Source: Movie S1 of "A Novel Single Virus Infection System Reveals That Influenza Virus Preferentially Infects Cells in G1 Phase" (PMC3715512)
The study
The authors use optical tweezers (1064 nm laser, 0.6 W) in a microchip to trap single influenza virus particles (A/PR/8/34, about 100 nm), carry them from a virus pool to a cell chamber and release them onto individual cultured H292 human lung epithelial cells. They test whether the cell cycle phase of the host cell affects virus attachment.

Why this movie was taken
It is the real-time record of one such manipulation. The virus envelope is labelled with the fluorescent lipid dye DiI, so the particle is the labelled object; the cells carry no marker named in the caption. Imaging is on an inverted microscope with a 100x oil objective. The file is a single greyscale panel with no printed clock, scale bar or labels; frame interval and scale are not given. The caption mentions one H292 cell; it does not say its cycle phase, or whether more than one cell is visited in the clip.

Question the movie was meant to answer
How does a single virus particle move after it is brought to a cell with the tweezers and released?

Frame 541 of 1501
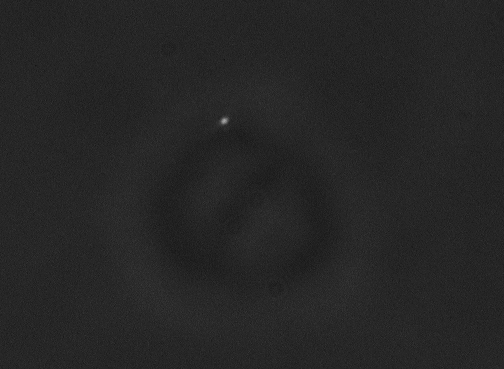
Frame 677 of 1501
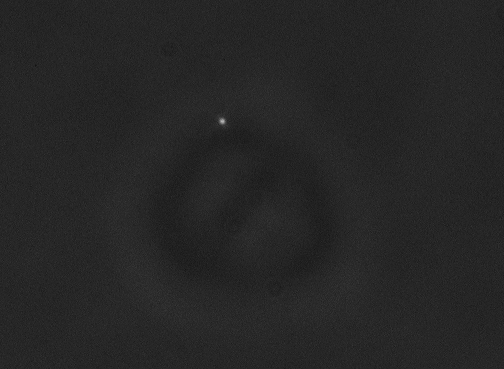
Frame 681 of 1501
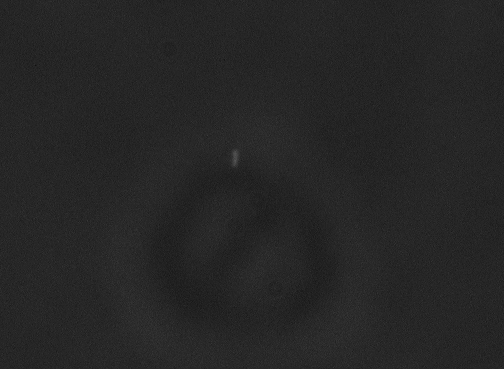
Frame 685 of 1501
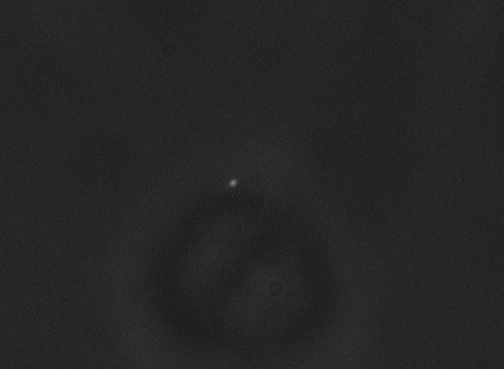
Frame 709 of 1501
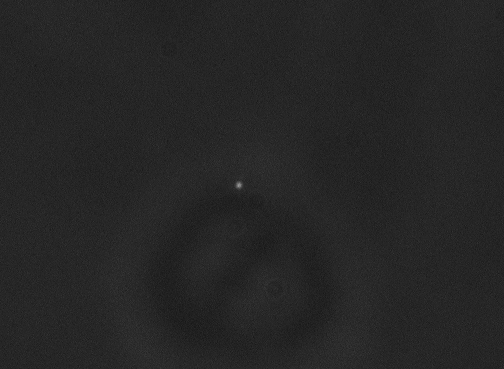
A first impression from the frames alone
Virus may be loosely confined over long times although its short steps look free. Seen: measured relative to the cell in the sampled frames, the virus stays within roughly a quarter of the cell's width along both axes for over 600 frames, always on the same side and through several stage shifts. Inference: the notes give a step of about 3 per cent of the cell's width per three frames. An unrestrained walk that long should typically range over roughly half the width per axis. This rough estimate challenges the notes' view that no restraint is needed. Known from other work: rounded mitotic cells keep thin retraction fibres, so a slack tether or a fibre too thin to see could permit free local steps yet limit the range. Sparse sampling, tracking gaps and selection of a particle that stayed visible could mimic this.

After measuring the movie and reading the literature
Virus lingers near cell; no tether detected
One virus particle let go beside one rounded cell stayed near one side of it for over 600 frames, but that is no narrower than a random drift often gives, so the movie offers no evidence of a tether, though a long slack one could not have been detected.

The first reader saw that a labelled influenza particle, let go beside a rounded cell, stayed on one side for over 600 frames, and suspected a slack tether. The tests that would settle this, inert beads, a fibre dye and more particles, are not available. I had one particle, one cell, 178 of 221 kept frames.

The lingering is real but was understated: relative to the registered cell the particle ranges over 59 by 72 pixels, 0.3 to 0.45 of the cell's width. Its steps are true motion, about 17 square pixels per axis against 0.2 when trapped.

The reader's expected half-width is right as a median; what it missed is the wide spread of random walks. With the same steps and gaps, 9% of walks are as narrow in x and 37% in y; taken together P = 0.15. Displacement grows linearly to 84 frames and then flattens, as single free tracks often do (P 0.14 to 0.34). A likelihood test finds no restoring force (P = 0.50). No whole-track test reaches 0.05, wherever the track is cut.

Some measurements lean the other way. Two late stretches are quiet (P = 0.037 and 0.008), though the positions are few and partly dim, and a scan that allows for picking the quietest gives 0.21. The particle before trapping has similar steps but is itself narrower than free walks in x (P = 0.02), so it is a poor control, although it shows that a narrow range can occur with no cell nearby.

The limit matters. The positions demand a tether radius of at least about 46 pixels, and a hard tether of 40 to 50 would be detected in only 26 to 32% of runs. Short tethers are ruled out; a long one is unproven, not excluded.

Free drift remains the simpler account. In frames 868-1012 the particle wandered more than 98% of walks, and it was finally held by the trap as the cell moved away. The operator also shifted stage and focus.

The paper calls the motion Brownian and the particle unbound and recaptured. Fig. 1E left resembles my track up to about frame 709. If so, its 'recaptured' mark is a moment when the particle was still moving (7 positions), and the later wandering is not plotted. Published confinement concerns viruses bound to membranes.

Verdict: lingering seen, tether not supported, cause untested.

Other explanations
1. Slack tether or unseen retraction fibre (about 6%). For: low x range, flattening MSD, weak power against radius >=40 px. Against: no fibre visible at gain 4 (too coarse to rule one out), no whole-track test positive. A tether shorter than about 46 px is ruled out by the positions. 
2. Operator and selection effects (about 60% likely to contribute; compatible with the main explanation). For: stage moved at 679-721 and 1120-1129, focus changed near 860-870 and 1020-1080, out-of-focus positions lost. Against: not needed for agreement with the null. 
3. Weak transient contacts with the cell or glycocalyx (about 12%). For: quiet late stretches; much time near the rim. Against: the quiet stretches are dim, few and not significant after the scan. 
4. Residual trap light (about 3%). For: the quiet stretch 1129-1153 lies nearer the trap's image position. Against: a held particle has about 0.2 px2 steps; at 688-706, beside the trap position, the particle still had 19/14 px2 steps, from only 7 positions. 
5. Cell as a reflecting wall: fits too (y range P = 0.64), and is a form of free drift.

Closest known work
PMC3715512 (source, opened): same particle and motion, said to be Brownian and unbound; no confinement analysis. PMC9412521 (opened at passages): HSV-1 after landing on cells shows free and confined segments by moment scaling, depending on glycosaminoglycans; bound virus, many tracks, much smaller question of receptor contact. PMC2777510 (opened at passages): review of diffusion, filopodial drift and submicrometre confinement of viruses on the plasma membrane. PMC10214370 (abstract only): influenza motility on receptor gradients. Nothing close was found for viruses on mitotic retraction fibres (one query). What is left as new: nothing established; only a quantitative check of one published track.

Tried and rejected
Confinement by range, radius of gyration, MSD, mean reversion and likelihood, then by end-frame sensitivity and a scan for quiet windows: none significant after allowing for the search. 
Joint low-range probability 0.036 is not a P value; calibrated it is 0.147. 
Corrected from my first draft: I had used the stretch before trapping as a clean free control. Its steps match (15.3/19.3 px2) but its range is itself narrower than walks (P = 0.021 in x, 0.185 in y) and its MSD per lag falls to 3.6/8.4 at 24 frames, with some stage or background shift. So it is a weak control. The second release gives P = 0.12 and 0.68, but the paper says the virus binds there, so it is not a free control either. 
Naive tracking locked on to cell spots after frame 1015 and an untethered tracker jumped after the second release; both were replaced. Physical units were not computed: scale and frame interval are not given.

